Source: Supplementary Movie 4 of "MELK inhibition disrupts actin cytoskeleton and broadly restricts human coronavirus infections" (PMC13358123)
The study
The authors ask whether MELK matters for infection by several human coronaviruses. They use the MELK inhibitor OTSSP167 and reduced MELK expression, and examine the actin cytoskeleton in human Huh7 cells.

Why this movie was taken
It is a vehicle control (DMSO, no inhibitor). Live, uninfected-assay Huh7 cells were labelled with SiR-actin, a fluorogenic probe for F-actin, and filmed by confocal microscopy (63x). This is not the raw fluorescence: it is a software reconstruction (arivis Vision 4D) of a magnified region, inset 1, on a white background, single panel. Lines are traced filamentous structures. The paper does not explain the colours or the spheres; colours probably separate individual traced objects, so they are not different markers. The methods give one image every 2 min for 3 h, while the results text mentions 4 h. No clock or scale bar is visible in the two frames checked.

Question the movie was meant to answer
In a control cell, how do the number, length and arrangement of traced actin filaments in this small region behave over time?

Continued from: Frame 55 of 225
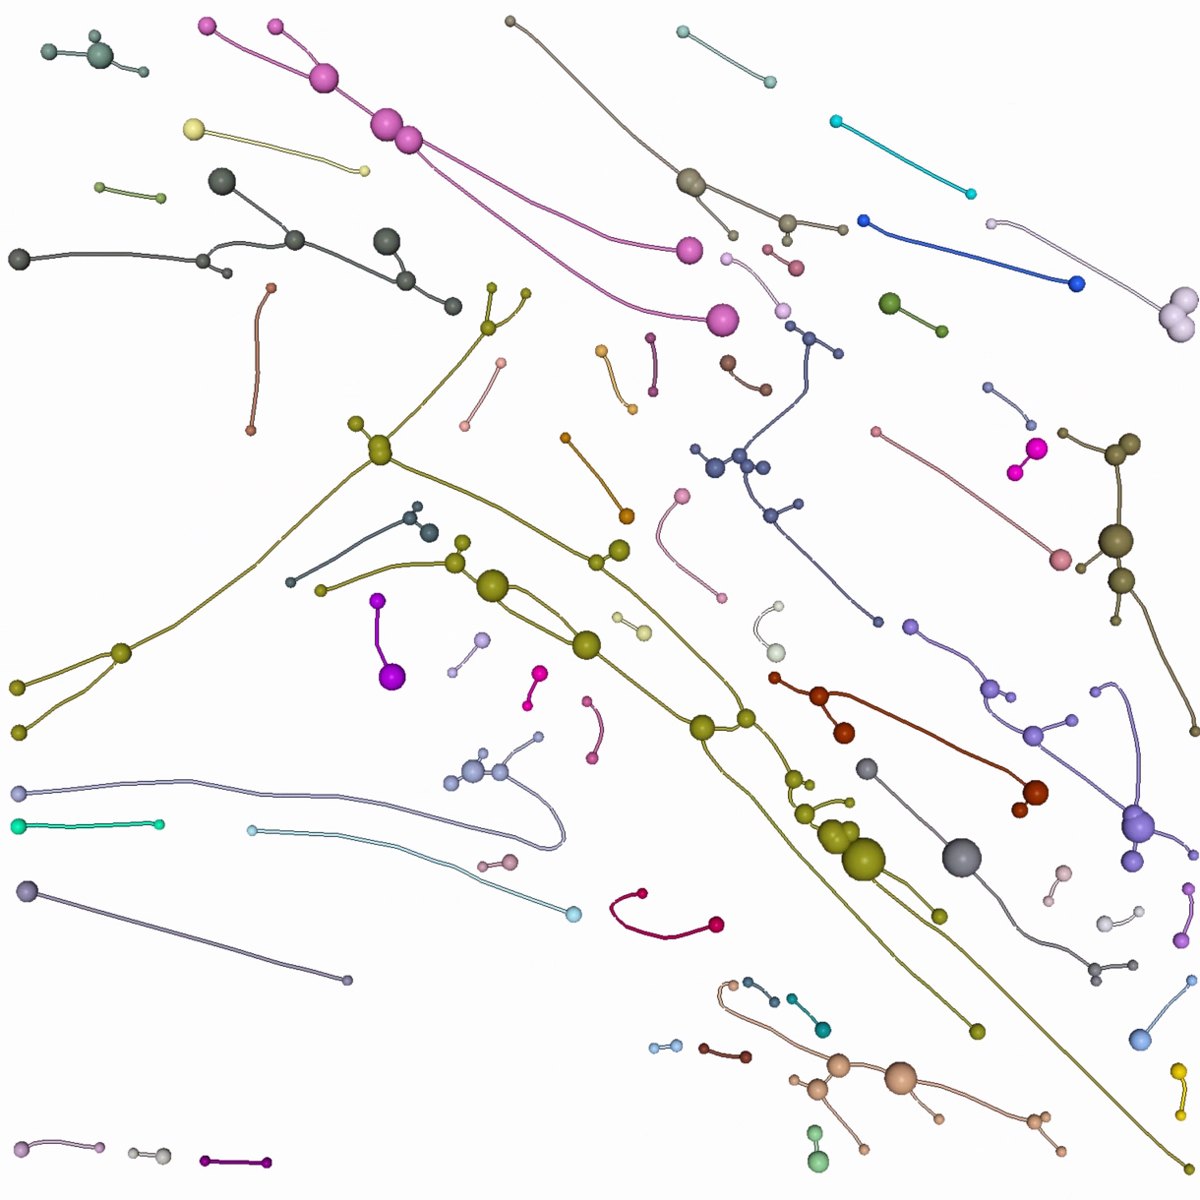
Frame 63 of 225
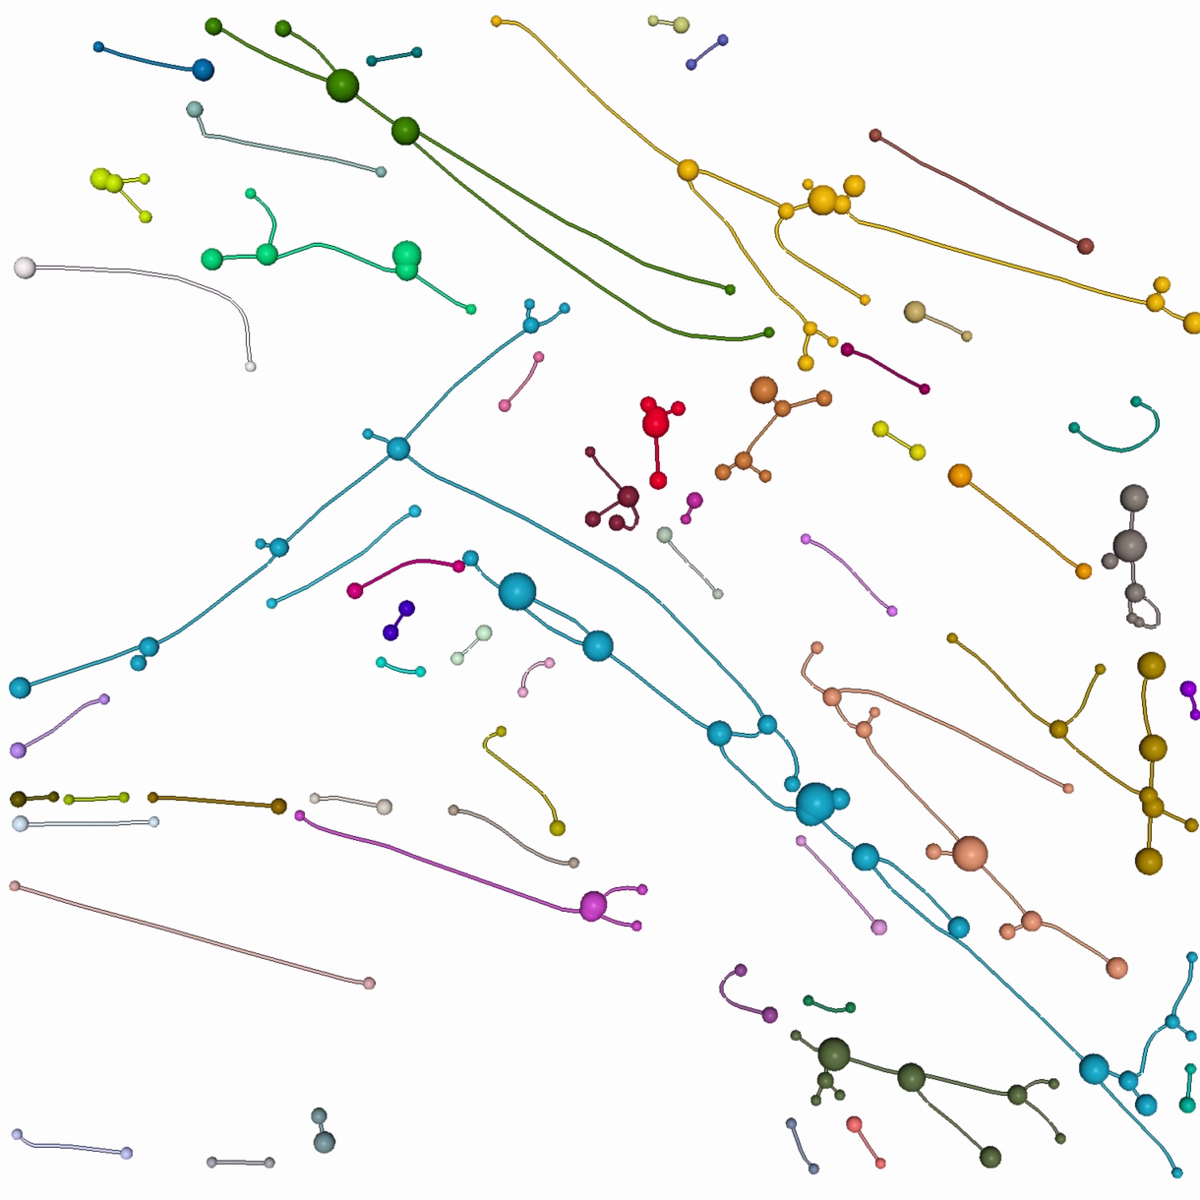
The cell reroutes its lowest main bundle while the long fibre beside it shortens. That bundle loses its link to the upper central bundle and becomes continuous with the lower one, an arrangement that then holds. The fibre beside it draws its far end back in two steps, comes free and remains as a short piece, so the partner exchange I inferred last time did not last. Its fluorescence shortens too, as a thin strand lying against the main bundle, so the change is real: merging into the thick bundle or disassembly from that end would both fit, and no recoil indicates rupture under tension. Some movie frames repeat, so these "steps" are single acquisitions, 2 min apart.

The two upper bundles extend their free ends steadily toward the flank, more than twice as far as their forks move. Growth at those ends is possible, as is a dim end becoming traceable.

The far-side fibre that had doubled falls back into in-line pieces, confirming gap bridging. The lower flank contact is traced again, as a smaller fork close to the edge of the view, and the far-side arm detaches again.

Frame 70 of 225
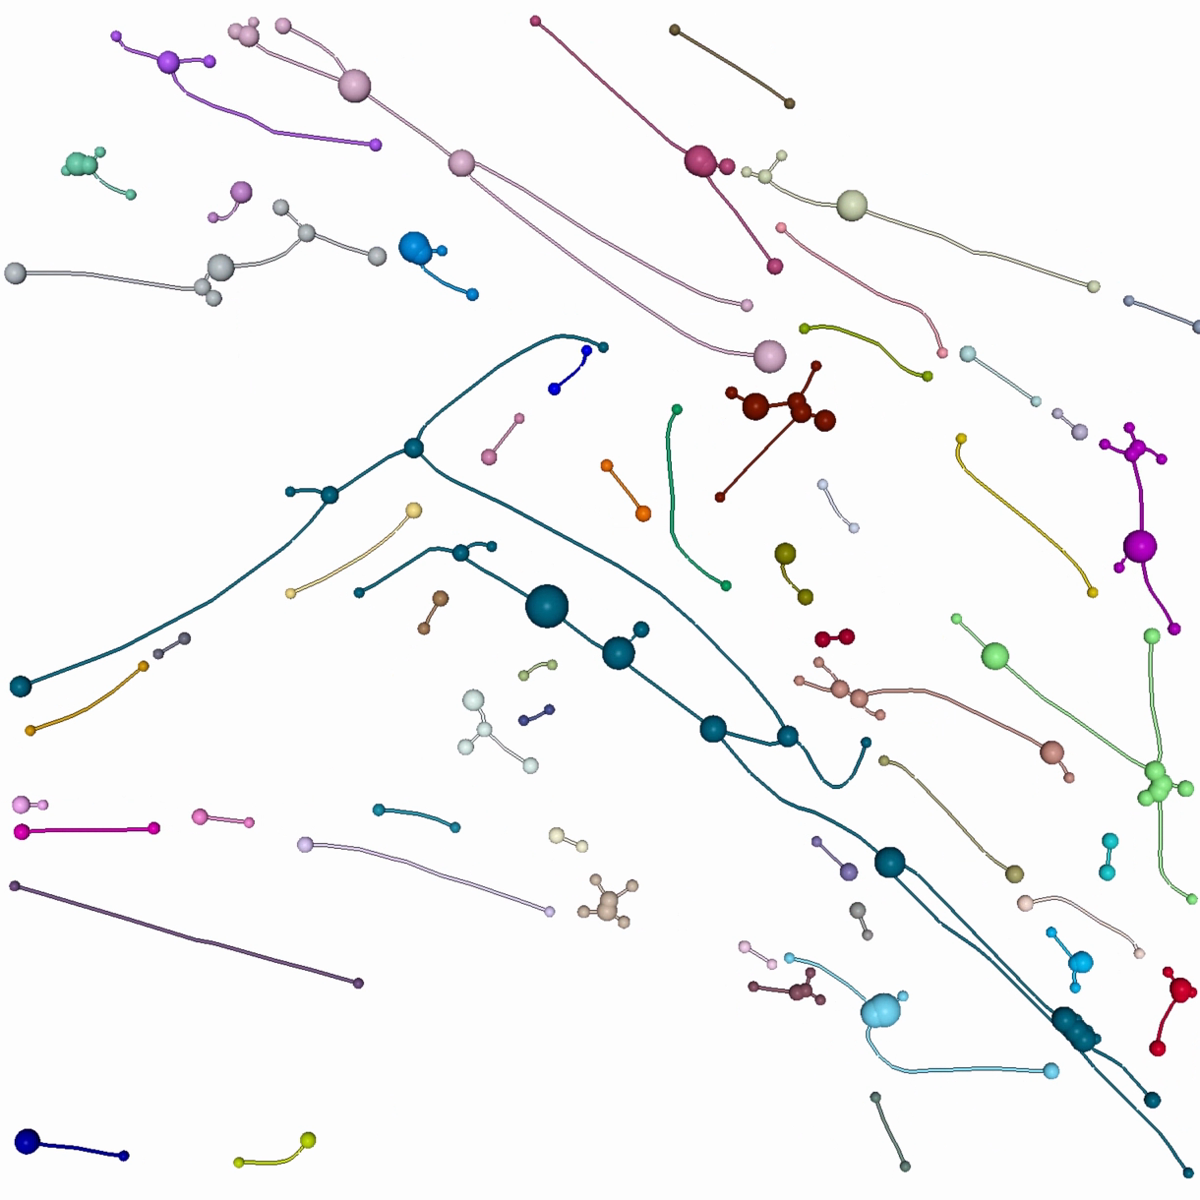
The cell's actin array is thinning here. Traced length falls by roughly a quarter between frames 60 and 68, and the SiR-actin fluorescence of the region is in steady decline while that of the surrounding field is not, so bleaching is an unlikely cause; loss of F-actin or of bound probe fits better.

The lowest main bundle is drawn as two close, parallel strands along more of its lower length, the second growing from a short side loop. The fluorescence shows the opposite tendency: the dark slit beside the bundle closes and one broad, smooth band remains. The tracing is therefore probably splitting one thick, saturated bundle, and a neighbouring strand may have fused with it. In other cells, contractile bundles thicken by such lateral fusion (PMC4714978).

Between this bundle and the flank, the lower branch of a forked fibre loses its outer piece, leaves the fork, and ends as aligned pieces. Nothing recoils, so local thinning fits better than tension failure. The lower flank contact is no longer traced as its fork reaches the edge of the view. One upper bundle's end withdraws and recovers, and their lower fork jumps along the bundle late, which suggests a changed branch point, though rapid zipping is possible. The far-side arm still flickers.

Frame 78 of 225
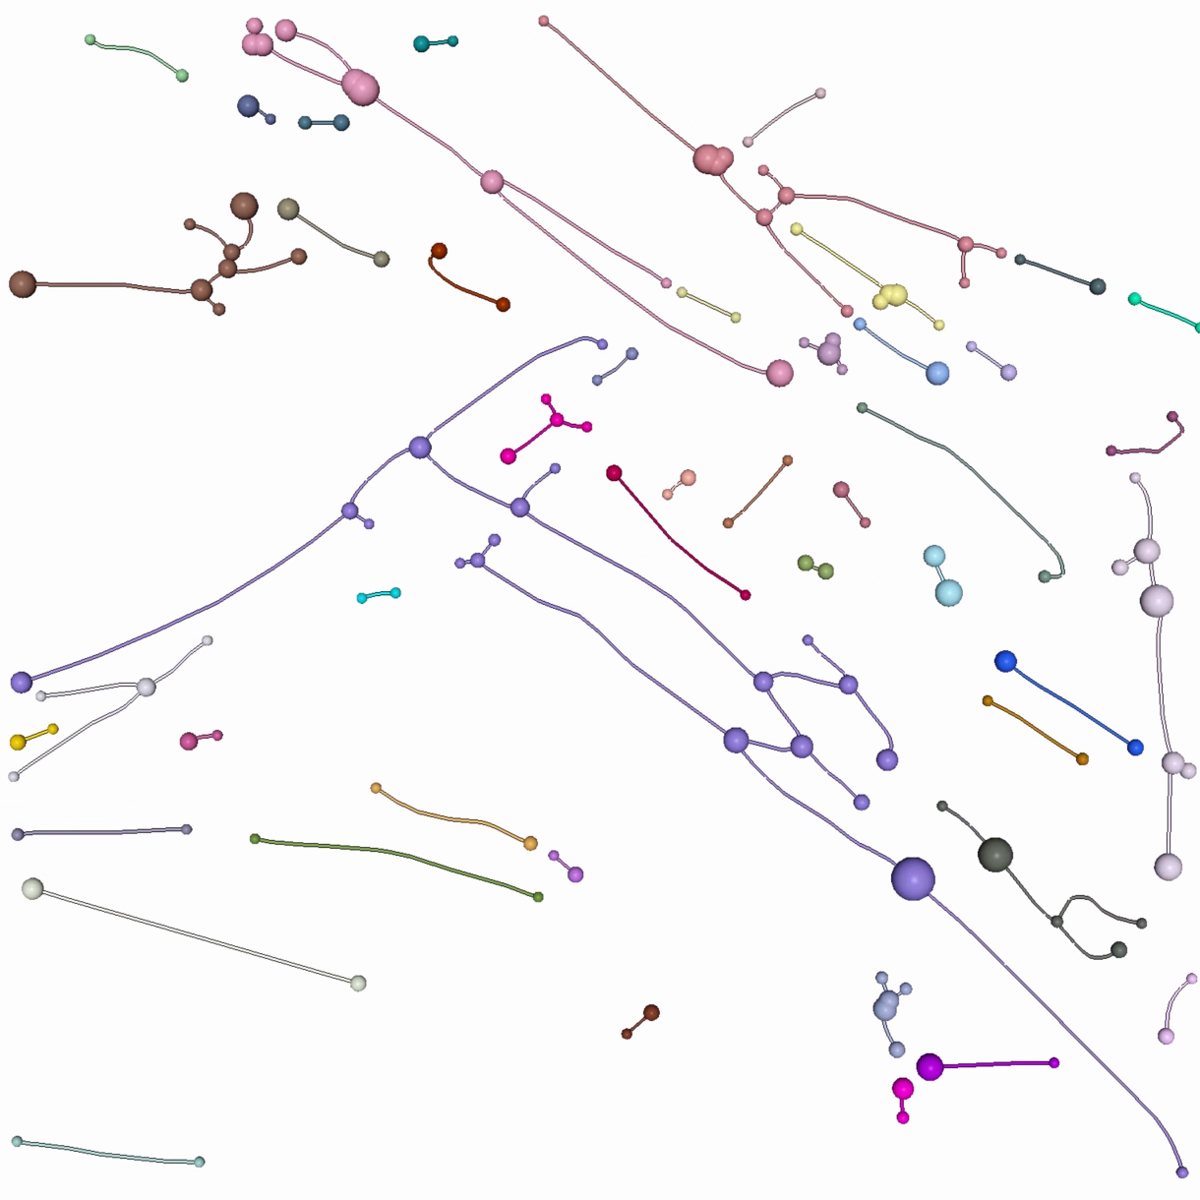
The cell keeps its lowest main bundle as a single thick band: the second traced strand beside it disappears, briefly returns as a shorter branch and is lost again, as expected if one broad SiR-actin signal was being split. Around it the array goes on losing traced pieces and fluorescence, so the cell is stripping this border down to its thickest stress fibres.

The upper central bundle connects sideways in stages: a short spur appears, then a bridge reaches the neighbouring fibre, whose long outer arm has separated. Crosslinking to a new partner could do this, as could a brighter gap. Below it, the cross-link between the two central bundles persists, while its hooked end gives way to a straighter continuation.

The upper fork slips back, then advances along its bundle, leaving its base nearly still; zipping remains possible, though the fork's upper arm also acquires a lasting gap. Two outer flank pieces become one continuous bundle, later losing the oblique inner bundle. Neither break shows recoil. On the far side, one short fibre nearly doubles abruptly, then holds, favouring gap bridging over steady tip growth.

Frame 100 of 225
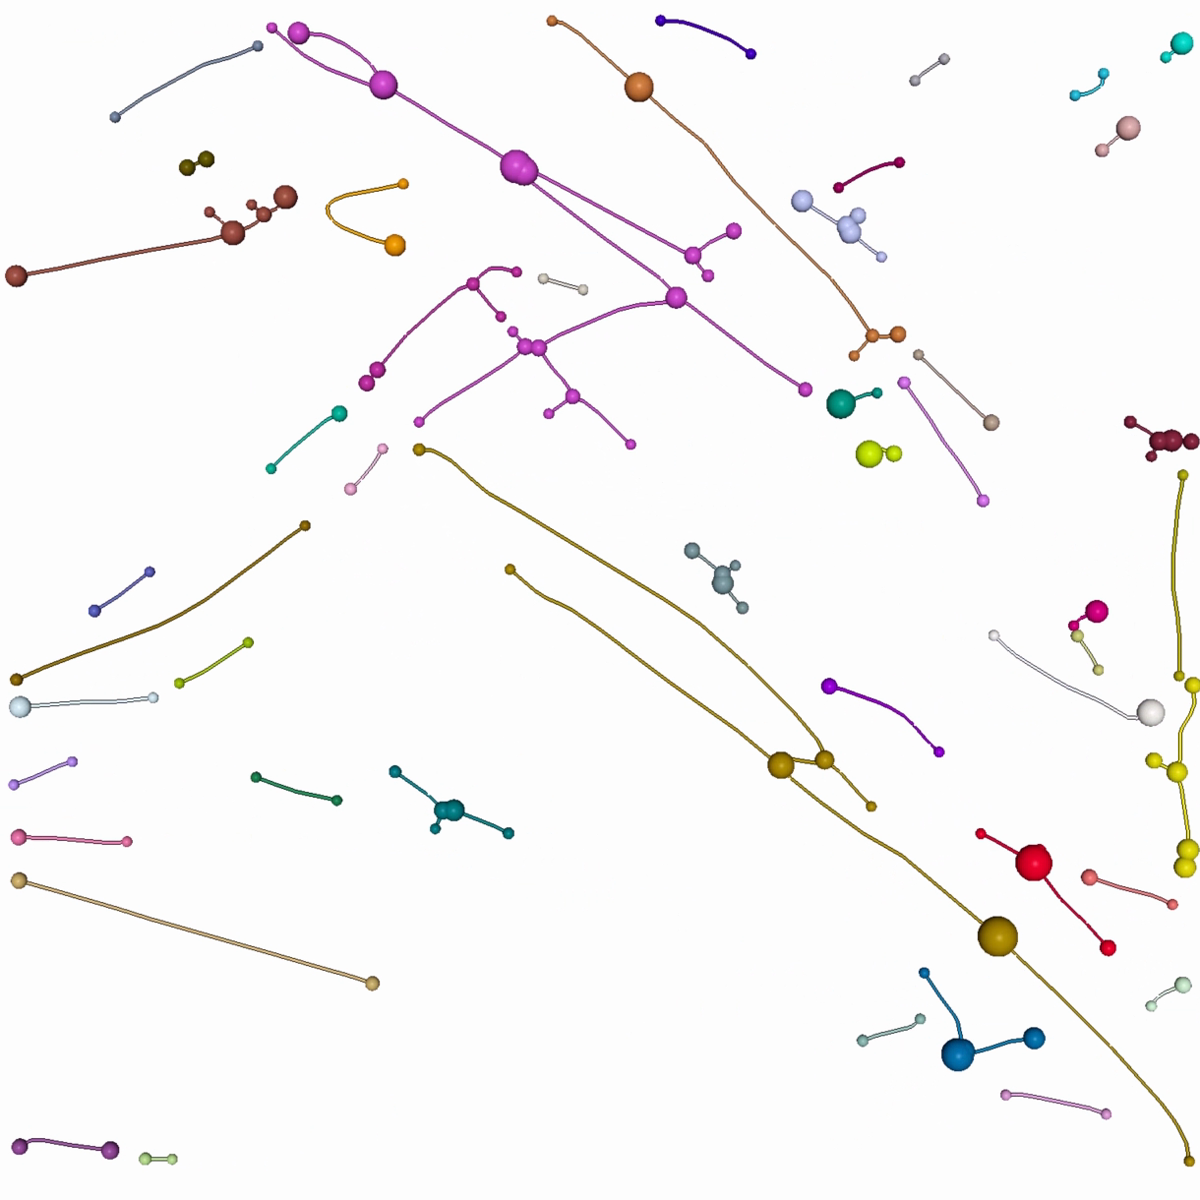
The bright cell's border array has become sparse. From about 40 to 80 min, the SiR-actin signal of this region falls by roughly 30% while the whole field stays level, and the traced length falls with it. The two central bundles and the lowest main bundle remain, as tensed contractile fibres may be spared when others disassemble (PMC4714978). Beyond the far side the cell-free gap is narrowing, and sample drift has nearly stopped.

A long arm that had joined the central array swaps partner: its free end moves toward the upper stress fibres and touches one late in the interval, while its link to the central array is lost. The fluorescence shows this arm as one of several thin, roughly parallel fibres that fan in from the far side and pass close by the outer tip of the central pair. Its "junctions" may therefore be fibres crossing, perhaps at different heights, and not crosslinked nodes. The far-side arm ends farther back without clear recoil.

The two central bundles first meet farther toward the flank, then their junction slips part-way back; reversible zipping or a changing branch point where close fibres overlap both fit. Below the array, a long isolated fibre lengthens, then shortens from both ends and is no longer traced, by disassembly, dimming or loss of focus.

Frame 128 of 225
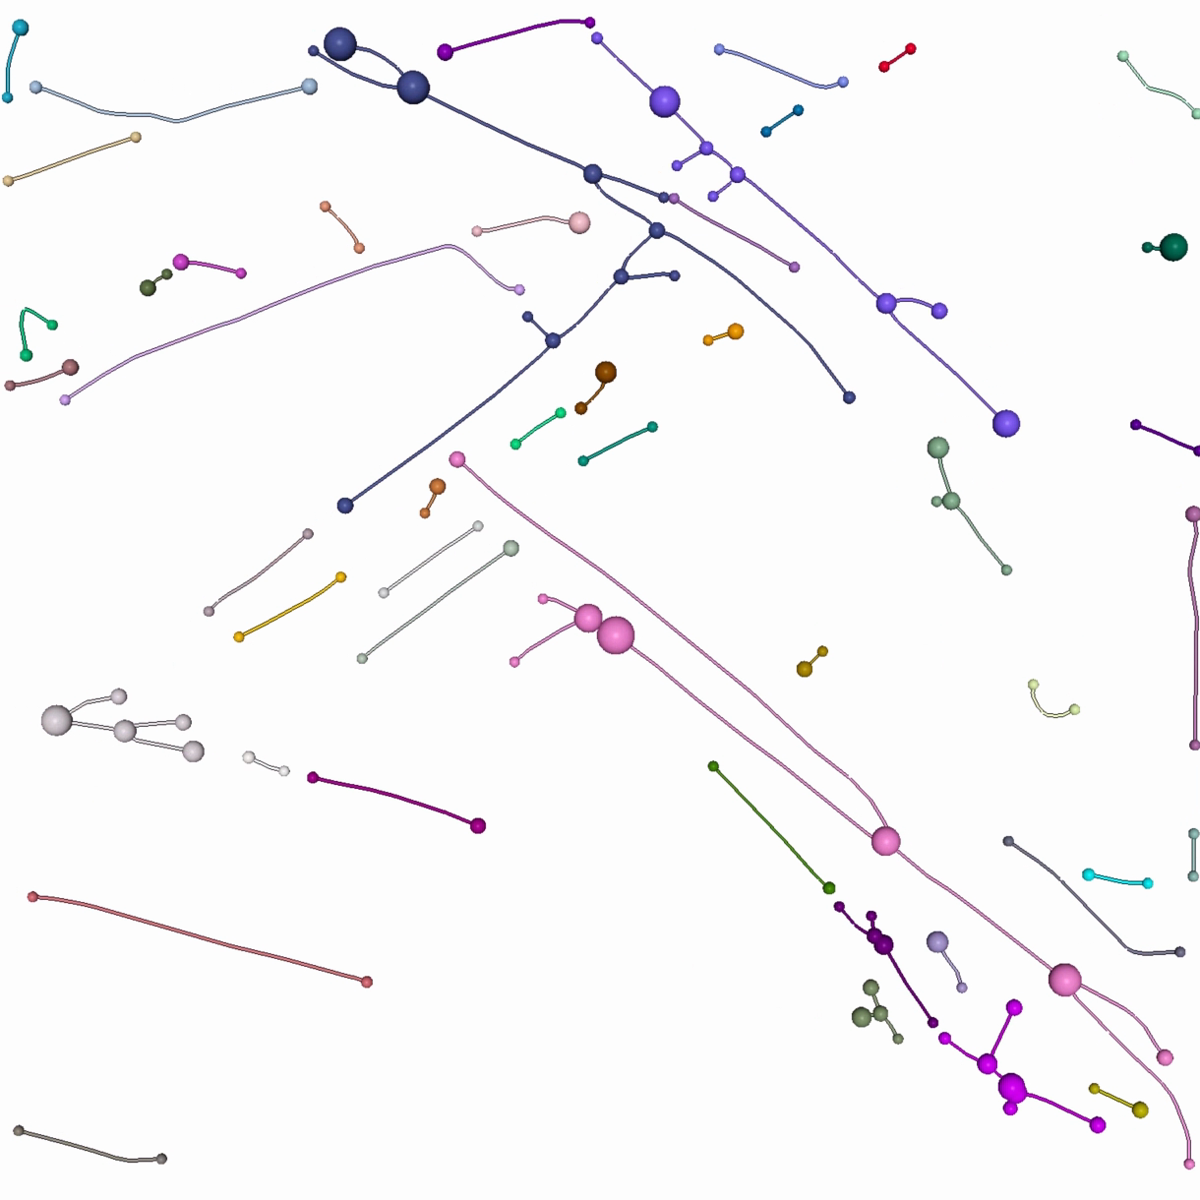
A new bundle is assembling beside the central pair. Late in the interval, traced pieces line up below the lowest main bundle, and SiR-actin signal there rises several-fold from near background, more than joining of trace gaps would give. Net actin assembly or recruitment of existing filaments could build it.

The arm that had just touched the upper stress fibres shortens from its free end, leaves a detached remnant and is gone midway, so that contact was brief. Meanwhile, neighbouring oblique fibres of the same fan move sideways and are traced as one longer bundle, which touches the central array intermittently and joins the upper fibres at the end. A long far-side fibre moves the same way, while the lowest far-side fibre and central bundles move much less. Sample drift is negligible by now, so this convergence is real; actomyosin flow or local cell deformation is probable, and the cell-free gap is closing alongside it.

The central junction switches between two positions rather than sliding, so I now favour alternating branch points over reversible zipping. The upper fork slips back, then advances well beyond its base, where zipping or a shifting crossing point remains possible. The lowest main bundle forks near its inner end, lastingly by the end of the interval.

